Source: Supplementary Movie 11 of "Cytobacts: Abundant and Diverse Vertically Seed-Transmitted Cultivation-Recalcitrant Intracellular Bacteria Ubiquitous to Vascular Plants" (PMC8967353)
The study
The authors survey about 100 genera of vascular plants by live bright-field microscopy of fresh tissue sections, looking for small particles inside cells that might be bacteria and recording whether they move. They also use culture plating and DNA sequencing on selected samples.

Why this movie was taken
It is the survey example for wheat (Triticum aestivum), coleoptile tissue. Tender tissue was surface-sterilised, cut by hand into thin sections (about 30-50 µm), rinsed and mounted in filtered sterile water, either unstained or with very dilute safranin; which was used here is not stated. Oil immersion, 1000× magnification. There is no fluorescent marker; the green-yellow colour is not a reporter. Single panel, no scale bar. The printed clock runs from 00:00:00 to 00:00:20, read as 20 s. The view differs between the first and last frames.

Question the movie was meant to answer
Are small particles visible in this tissue, where are they, and do any of them move?

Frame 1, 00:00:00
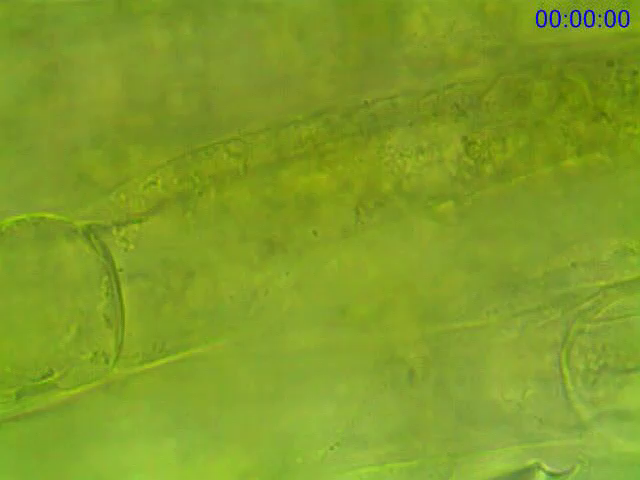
The wheat coleoptile is the sheath that shields the emerging grass shoot, and it lengthens mainly because its cells take up water into a large central vacuole while their walls yield. Those cells fit that design here: long side walls run roughly parallel, curved end walls close off neighbouring cells, and broad clear interiors are probably vacuole. In living cells of this kind, the cytoplasm is a thin layer pressed against the wall plus strands crossing the vacuole, and myosin pulling along actin carries mitochondria, plastids, Golgi bodies and lipid droplets through it.

Granular material lies where such cytoplasm would be, along the upper side wall of the long central cell, in a patch farther along that cell, and beside the curved end walls, including within the neighbour at its far end. A few isolated dark specks sit over the clearer interior. With no label, contrast comes from refraction and absorption, so organelles, bacteria and debris near a micrometre across can look alike.

The experiment asks whether these particles move, and how: Brownian jiggling, directed streaming or self-propulsion. One frame cannot show that, nor whether cells cut by hand remain alive; it establishes only that particles are present and mostly near the walls.

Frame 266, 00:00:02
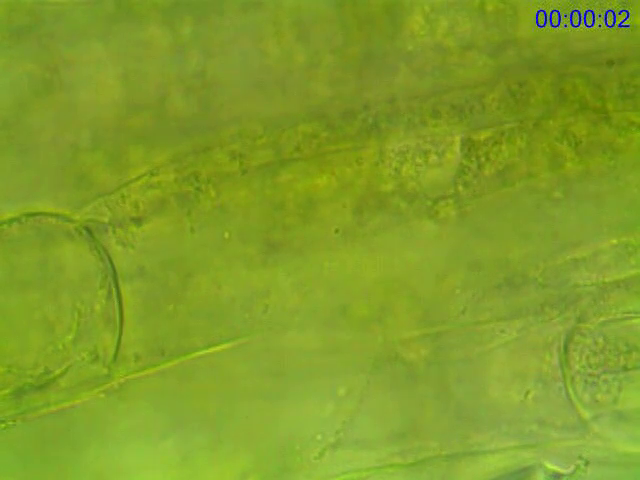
Some particles are moving within the tissue. A dark speck over the clear interior of the central cell shifts away from the curved end wall in small steps that often reverse, and a second speck near that wall moves a similar distance the same way before it is lost; a third between them jostles too. The walls hold their position and focus is steady for the first 1.4 s or so, so this is neither stage drift nor refocusing. The specks probably float in the vacuole or in water within a cut cell. Their spread grows in proportion to time and the net shifts are no larger than such random steps would build up, so Brownian jostling suffices; the shared direction leaves a weak fluid flow possible, and brief swimming is not excluded.

The larger change follows, a refocus to another depth, which reveals rather than creates the crowded granules in the neighbour beyond the far end wall. It also brings up a pale, smooth-edged compartment amid the granular patch, perhaps a vacuole lobe or nucleus. A second wall-like line now runs below the upper side wall, so the granules I assigned to the central cell may partly belong to an overlapping cell.

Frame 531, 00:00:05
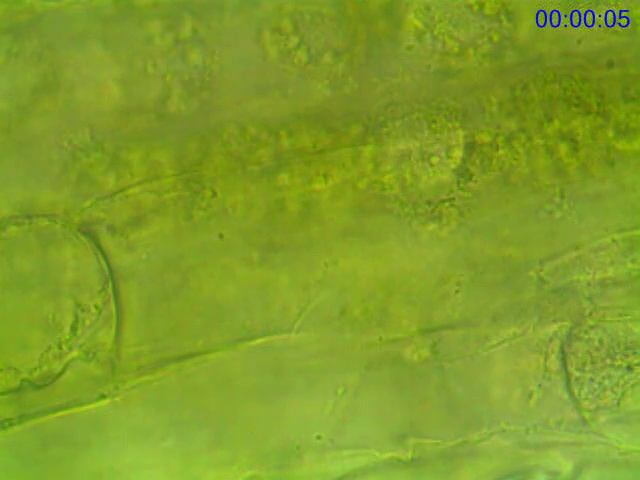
The cells show no obvious cytoplasmic streaming over these three seconds: the granules by the side wall and around the pale compartment stay in place, though continued refocusing could hide small movements. Only isolated particles shift. One over the clear interior makes small back-and-forth steps with a slight net drift toward the curved end wall, turning from bright to dark as focus passes it. That suits Brownian motion in fluid, and weakens my earlier suggestion of a steady flow away from that wall. Its size alone cannot separate an organelle from a bacterium.

The new depth shows the pale compartment as rounded, granule-ringed, with a small bright spot inside, now more like a nucleus with a nucleolus. Two similar granule-rimmed bodies in the tissue above could be nuclei ringed by plastids. Inside the cell behind the curved end wall, a granule-lined, wavy boundary stands off the corner, probably the tonoplast or a protoplast pulled from its wall after cutting.

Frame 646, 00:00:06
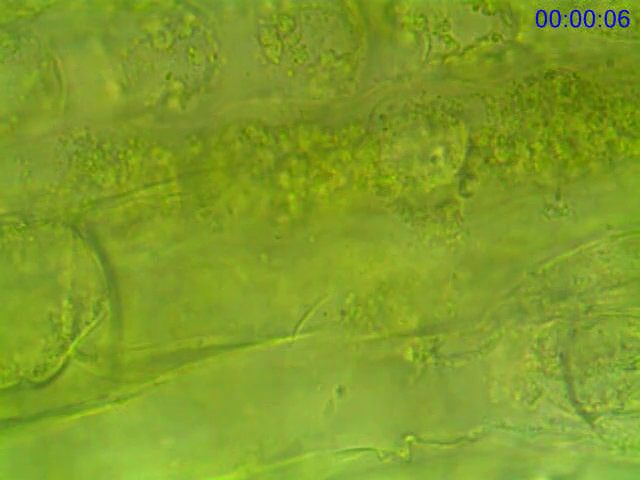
The cells mostly hold still over this second, and continued refocusing accounts for nearly all the change. The granules beside the upper side wall sharpen into a dense, packed layer with no collective movement, so streaming remains undetected. The isolated specks over the central cell fade close to where they were, which is loss of focus rather than travel.

The pale compartment keeps its rounded edge, and its inner spot stays put as it sharpens, which fits a nucleus with a nucleolus, though a granule lying over it remains possible.

The granule-rimmed bodies in the tissue above now show separate rounded particles around clear interiors, some with curved walls beside them. My reading of those as nuclei looks less likely; they are probably small cells whose plastids line a vacuole. Near the far end wall, a granule clump trails a thin curved line, perhaps a cytoplasmic strand or detached protoplast edge. Particles this large and anchored suit organelles better than free bacteria, but smaller grains remain unidentified.

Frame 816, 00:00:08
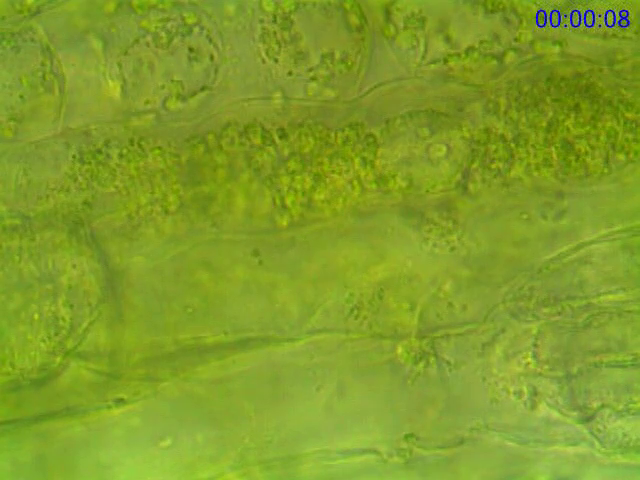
The densely granular cytoplasm now looks like it belongs to a separate elongated cell. As focus moves through the section, a wavy wall sharpens above the granules and a fainter boundary below them, so my earlier placement of this layer along the central cell's side wall was probably wrong. The inner spot of the pale compartment resolves into a round, sharp-edged body that stays in place while the surrounding zone remains nearly granule-free. That strengthens the nucleus-and-nucleolus reading.

The packed granules resolve as rounded bodies crowding up to the nucleus, probably plastids or other organelles, and they show no collective streaming. In the tissue above, granules line the cell edges around clear centres, supporting peripheral cytoplasm around vacuoles.

Isolated dark specks over the clear region near the far end wall make small, reversing shifts without sustained travel before some fade from focus. Brownian motion suffices to explain this; neither swimming nor bacterial identity is shown.

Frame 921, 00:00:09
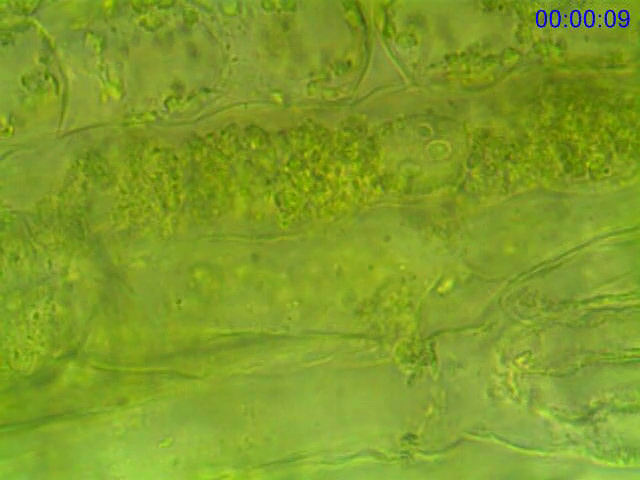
The nucleus of the granule-packed cell now appears to contain several rounded bodies: the sharp-edged one persists in place, and a smaller one beside it and a fainter one nearer the opposite edge come into view as focus shifts. Hexaploid wheat carries several nucleolus-organising chromosome sites, and its nuclei often hold more than one nucleolus, so this is probably a multinucleolate nucleus. My single-nucleolus reading was too simple, although droplets or small vacuoles in a clear compartment could look similar without a DNA stain.

The surrounding organelles remain packed against the nucleus without collective movement. In the tissue above, two diverging walls sharpen into a wedge, probably an intercellular space where neighbouring cells separate. The curved strand near the far end wall ends beside a bright body that stays put while sharpening, suggesting attachment rather than free suspension. Isolated specks appear and fade over the clear interior, but no continuous track shows swimming or streaming, and refocusing explains most of these changes.

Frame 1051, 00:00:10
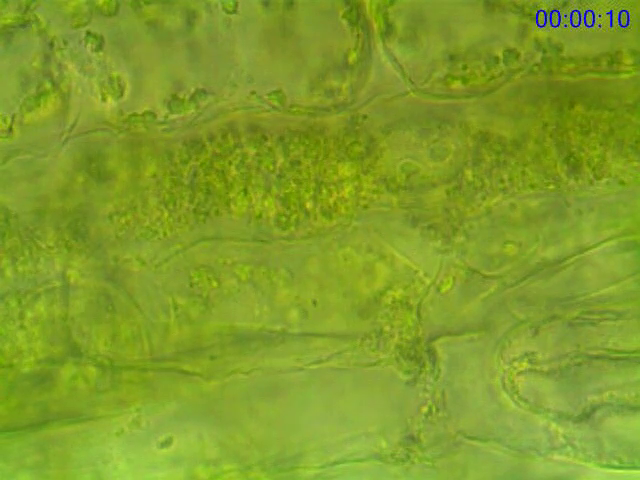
The tissue shows no new activity this second; the focus moves deeper or shallower and exposes more of its cell architecture. The curved line near the far end wall now joins other lines at a branching junction, so it is probably a cell wall rather than the cytoplasmic strand I proposed. Granular material follows this junction and the end wall below it as a continuous band, consistent with cytoplasm held there, alive or coagulated after cutting. Beyond it, a rounded cell end sharpens, with granules and folded lines inside that may be a shrunken protoplast.

In the presumed nucleus, the sharp-edged body fades while the one toward the opposite edge gains a crisp rim. They therefore lie at different depths, as several nucleoli would, though droplets could too.

Plastid-sized bodies along the upper cells' walls stay anchored. The few dark specks over clear areas make only small shifts or fade nearly in place: Brownian motion is enough, and neither streaming nor swimming is evident.

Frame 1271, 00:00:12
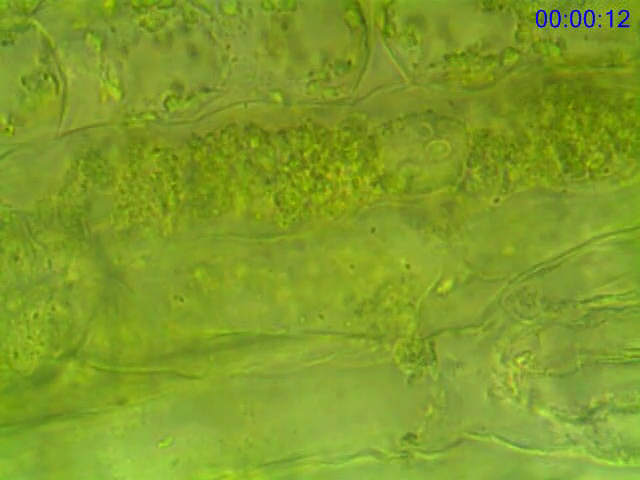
The granule-packed cell keeps its contents in place as focus moves one way, pauses for about 1.5 s, then reverses and passes its starting depth. Granule clusters and walls blur and return at the same positions, so streaming stays undetected and refocusing explains most changes.

At this depth the nucleus shows a nearly complete smooth outline, spanning much of the cell's width, with granules pressed against both sides but largely excluded from it. A bright-centred, sharp-rimmed body and a smaller ring lie inside, strengthening the nucleus reading, with probably more than one nucleolus.

The packed granules are clearly smaller than the rounded, plastid-like bodies along the upper cells' walls, so my suggestion that they are plastids now looks less likely. Mitochondria, lipid droplets or small proplastids fit better; bacteria are not excluded by appearance alone.

During the pause, a dark speck over the clear interior of the central cell hovers with small reversing shifts, as Brownian motion would give. More dark specks come into focus as the sweep reverses, and none travels on a sustained path.

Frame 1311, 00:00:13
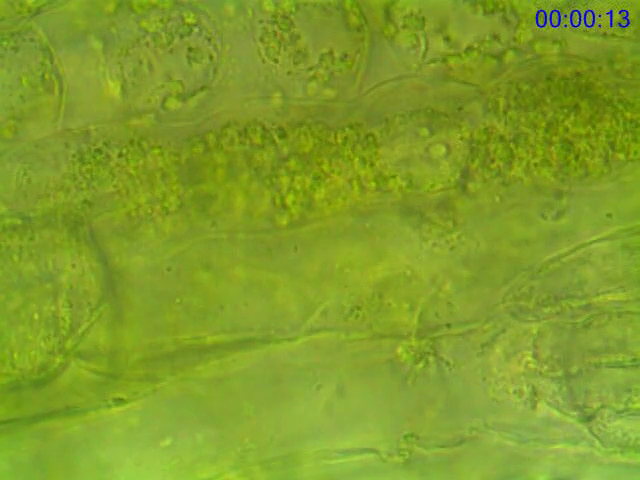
The upper cells keep their particles in a peripheral layer around clear centres: as focus shifts, two of these cells show nearly continuous rounded rims of granules, as expected when a large vacuole presses cytoplasm outward. These rims come from a new optical plane; the granules did not gather there during this second.

In the granule-packed cell, the nucleus loses its crisp outline while its two inner bodies fade, then return at the same positions. That fits fixed nucleoli, though droplets remain possible. The surrounding organelles show no streaming.

A granular patch below the nucleus also comes into view, perhaps cytoplasm of the central cell. The clump at the far end wall now shows short radiating threads, possibly cytoplasmic strands or coagulated remnants. Specks over the clear interior shift only slightly as they fade or appear, so weak Brownian motion suffices; swimming is not evident.

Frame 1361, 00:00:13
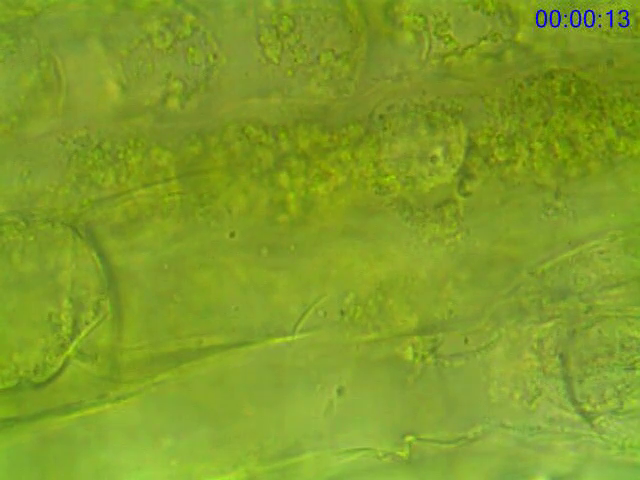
The nucleus of the granule-packed cell comes into the focal plane as a rounded body with a crisp edge, and its cytoplasm seems to wrap around it. Fine granules now form an arc over its upper margin, and darker ones line its lower side. In plant cells, a thin cytoplasmic shell normally encloses the nucleus and links it to the layer along the wall. The granular patch below nearly meets this shell, so it may be perinuclear cytoplasm rather than part of the central cell, as I suggested. A boundary seen earlier between them leaves this open.

One bright inner body persists, its centre darkening with focus, so a nucleolus or a droplet would both fit.

The packed organelles still do not stream. A dark speck over the central cell's clear interior comes into focus and then barely moves, which gives no sign of swimming. Another near the far end wall fades without a traceable path. In under a second, slow movement could be missed.

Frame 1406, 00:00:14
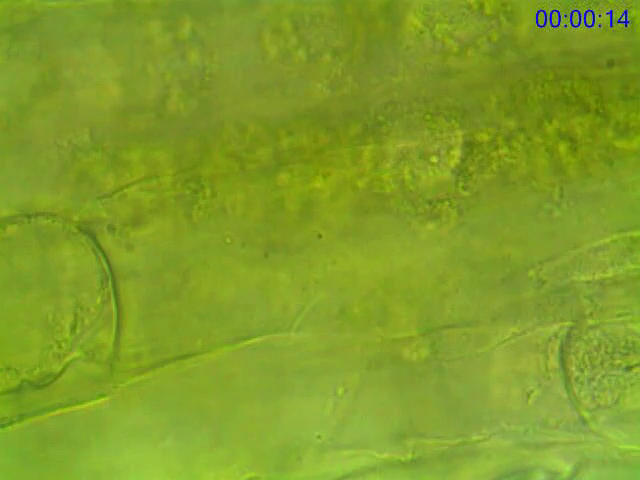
The central cell and the granule-packed cell probably overlap in depth. As focus leaves the packed organelles, a thin wall line rises from the near end wall, crosses the blurred granules and reaches the nucleus, as a sloping shared wall would. Fine granules now cover part of the nuclear area, supporting a cytoplasmic shell; its bright inner body persists.

In the neighbour behind the near end wall, that wall sharpens into a smooth curve while the diagonal boundary across its corner broadens and fades. That stout, straight line is probably an oblique wall facet bordering a corner space, rather than the tonoplast or shrunken protoplast I proposed. Granules stay along its inner side.

In the rounded cell at the far end, dense fine granules nearly reach its wall, perhaps cortical cytoplasm seen face-on, making a shrunken protoplast less likely there.

One speck over the central cell turns from dark to bright with focus, moving barely at all; neither streaming nor swimming is evident.

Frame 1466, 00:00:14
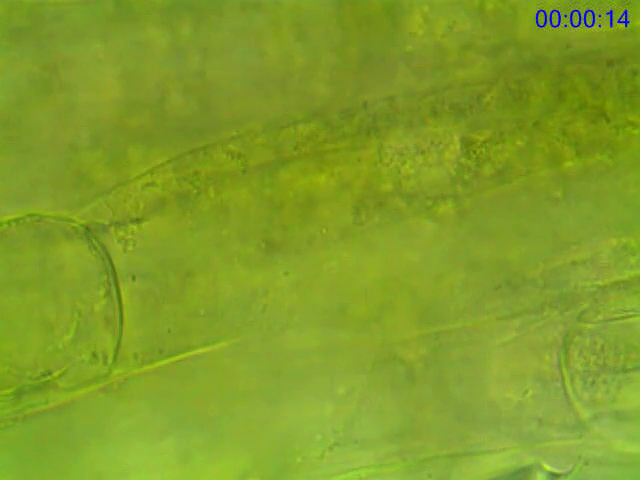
The granule-packed cell now shows more of its wall outline, because focus has moved within the section rather than because the cell changed. Its upper wall sharpens into one long curve descending to the corner of the near end wall, while a fainter lower boundary runs beyond the nucleus. This suggests a tapering cell overlapping the central one. The lower line cannot be followed to the corner, so the granules could still be cytoplasm along the central cell's own side wall.

The nucleus loses its bright inner body behind fine speckling, as expected if focus leaves its interior for the thin cytoplasm over it.

At that corner, a clump of small rounded bodies resolves in place, probably organelles held in cytoplasm, though a bacterial cluster could look the same. A dark speck just beyond the end wall sharpens and shifts only slightly, no more than Brownian jostling would give. In less than a second, neither streaming nor swimming is evident.

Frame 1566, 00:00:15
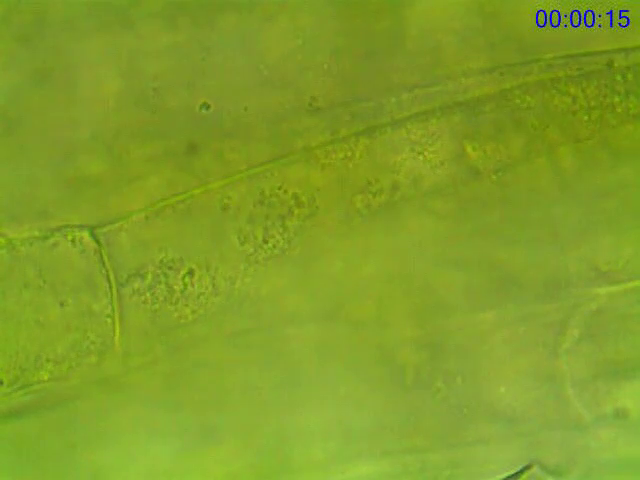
The central cell now shows what is probably its cytoplasm face-on. Focus has moved from the vacuole toward one face of the cell, and a cluster of fine granules sharpens beside the near end wall, followed by another farther along. Neither travels into place, so they were already there, and their staggered appearance fits a face tilted to the focal plane. Mitochondria or lipid droplets held in the thin cytoplasm are likely, though bacterial clusters could look the same.

In the neighbour behind that wall, scattered fine granules likewise replace the clear interior.

The shared wall becomes a continuous line from the end-wall corner and, as a sloping wall would, has shifted further across the granule-packed area. The blurred nucleus and packed organelles now project on the central cell's side of it. That does not make them part of the central cell, because at their own depth a wall ran along either side of them; the two cells more likely overlap in depth. A narrowing strip beyond the wall belongs to a neighbour, perhaps the same granular cell.

A dark speck over the tissue above sharpens and barely moves. The clusters show no collective streaming, and no particle visibly swims, although refocusing could hide jiggling within them.

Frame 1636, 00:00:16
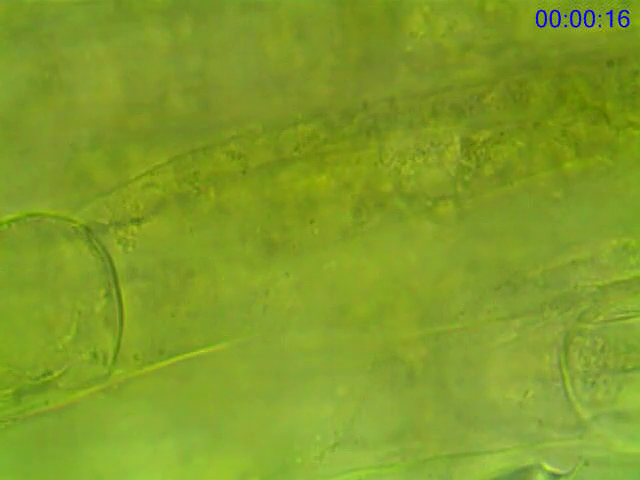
The central cell again shows its clear, probably vacuolar interior, because focus has moved back from the cytoplasm at its face. The farther granule cluster blurs first and the one beside the near end wall follows, the reverse of their order of appearance and without travel. This supports a tilted layer of cytoplasm in which the granules are held.

The neighbour behind that wall likewise loses its scattered granules and shows a rounded outline, with small clumps left along the end wall and in its lower corner, as peripheral cytoplasm around a vacuole would look. The central cell's lower side wall sharpens from that corner.

Above, a second boundary appears beyond the shared wall, with fine granules between them, so a separate, tapering granular cell fits this strip. The nucleus, still blurred, lies astride the sloping wall in projection, so this depth alone does not settle how far the two cells overlap. At the far end, granules reappear behind a sharpening curved wall. No streaming or swimming is evident, though such rapid refocusing could hide slow movement.

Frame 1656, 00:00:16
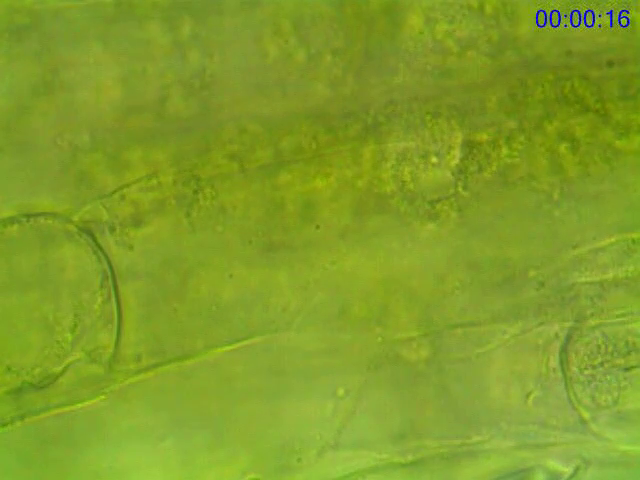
The neighbour behind the near end wall holds granules along the inner side of a boundary that cuts off its lower corner. As focus moves, this boundary sharpens as an irregular, wavy line, and granules continue from it in an arc up to the end wall, leaving a clear gap outside. The same outline appeared at this depth seconds earlier in the same place, so nothing is retracting. At adjoining depths it was stout and straight, which keeps an oblique wall facet bordering a corner space likelier than a tonoplast or withdrawn protoplast; its waviness here leaves those open.

The nuclear area regains a small bright inner spot among fine granules, with darker granules along its lower edge, as when focus passes from the covering cytoplasm back into a nucleus. The tapering strip's upper wall fades while the shared wall persists.

In the cell below, a thin, particle-dotted line emerges, perhaps a cytoplasmic strand, but no particle visibly travels along it. Several dark specks sharpen over the central cell's clear interior and hardly shift; neither streaming nor swimming is evident in under a second.

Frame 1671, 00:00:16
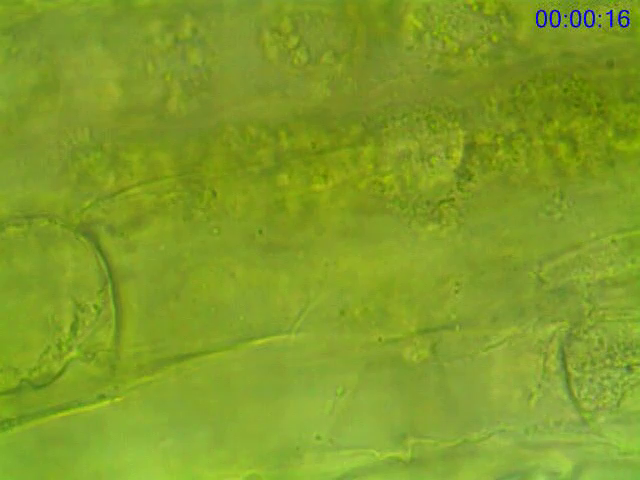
The neighbour behind the near end wall shows more of the boundary across its corner, and its contents have not moved. The wavy boundary stays in place while granules sharpen along its inner side, and a thin line bridges from its peak to the end wall. In plasmolysed plant cells, fine Hechtian strands can tether a retracted membrane to the wall. Here the line lies where a stout, straight boundary showed in earlier passes through neighbouring depths, so it is more probably that wall facet coming into focus, with peripheral cytoplasm lining it. The mount is water, which would not shrink a protoplast osmotically; cutting damage could still detach one, but no retraction is seen.

The nucleus regains a smooth edge on one side with granules wrapped beneath it, supporting a cytoplasmic shell. In the cell below, the dotted line breaks into a short fragment as focus moves, so a continuous strand is less certain. The upper cells' plastid-like bodies return in place.

Two specks over the central cell's clear interior, one dark and one bright-centred, barely shift; neither streaming nor swimming is evident.

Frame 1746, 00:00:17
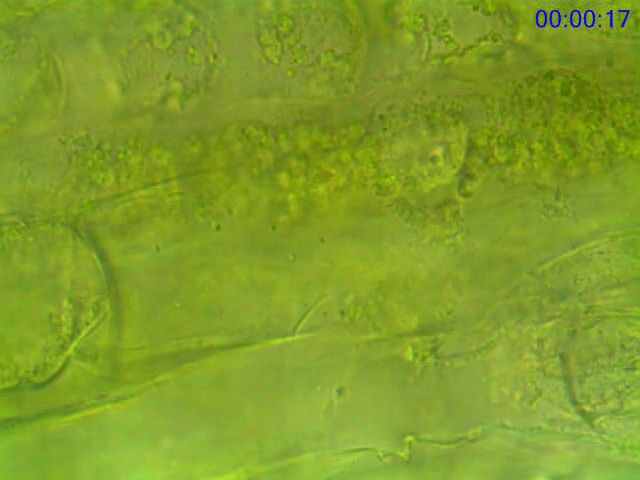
The granule-packed strip keeps its organelles around the nucleus rather than streaming them past it. As focus moves one way through the section, the granules sharpen in place along both flanks, and a dotted margin forms an arc over the nucleus and continues below it. This makes a cytoplasmic shell more convincing. The inner body regains a crisp rim without travelling, as a nucleolus would, though a droplet still fits.

In the neighbour behind the near end wall, the thin bridge becomes a stout, smooth line running into the corner boundary while the granules inside blur. A membrane tether should stay fine, and the line takes this form in every pass through this depth, so an oblique wall facet is the better reading and a detached protoplast is unlikely here.

The upper cells again show plastid-like bodies rimming clear centres. More dark specks come into focus over the central cell's clear interior; one may have shifted a few of its own widths, but its identity between planes is uncertain. Brownian motion would suffice, and swimming is not shown.

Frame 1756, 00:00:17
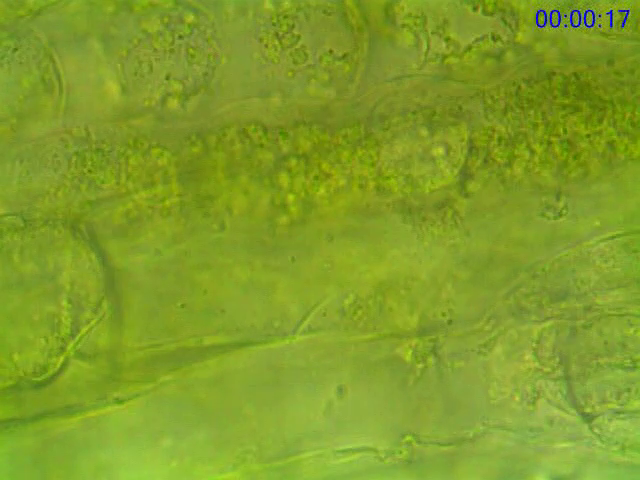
The cells around the far end wall probably meet at a three-way wall junction. As focus shifts, lines converge on a dark corner at the base of the stout wall there, and the curved wall above becomes more continuous, outlining a tapering cell end that overlaps its neighbours. The curved line beside the granule clump breaks up while the clump stays in place, so line and clump probably lie at different depths, which weakens the attachment I suggested.

In the granular strip, organelles on both sides of the nucleus sharpen without travelling, while the nucleolus-like body loses its rim. Two upper cells now show particles across their faces as well as their edges, as expected when focus enters the cytoplasm covering a vacuole.

One dark speck over the central cell's clear interior hardly shifts. Others fade, and a close pair appears near the far end wall without a traceable approach. The pair could be organelles or bacteria; neither streaming nor swimming is shown.

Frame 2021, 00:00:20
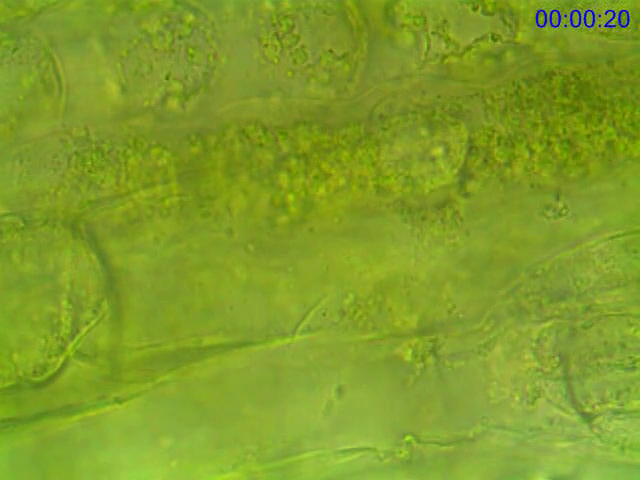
The central cell holds loose particles in fluid, while its neighbours' contents stay anchored. Focus is now nearly steady, so the contrast is clearer: the packed granules, the nucleus with its inner body, and the upper cells' plastid-like bodies keep their positions for almost three seconds, and they lie where they lay on both earlier passes through this depth, to within about 1% of the nucleus's width. Meanwhile dark and bright specks over the clear interior of the central cell hover, fade and reappear, and nearly all the moving particles lie there rather than over the cells around it. That argues for particles inside this cell rather than debris floating over the section. I attributed most fading to refocusing, but some specks do diffuse in and out of the thin focal layer.

In Nicotiana leaf epidermis, mitochondria and Golgi bodies average 0.6-1.5 micrometres per second (PMC4591342); similar transport would visibly displace granules here. Streaming is probably slow or halted, perhaps by cutting, although viability was not tested.

The specks show no common drift, and their mean squared displacement grows roughly in proportion to time up to about 0.6 s, as Brownian motion predicts. The movie does not show whether they are bacteria or organelles.

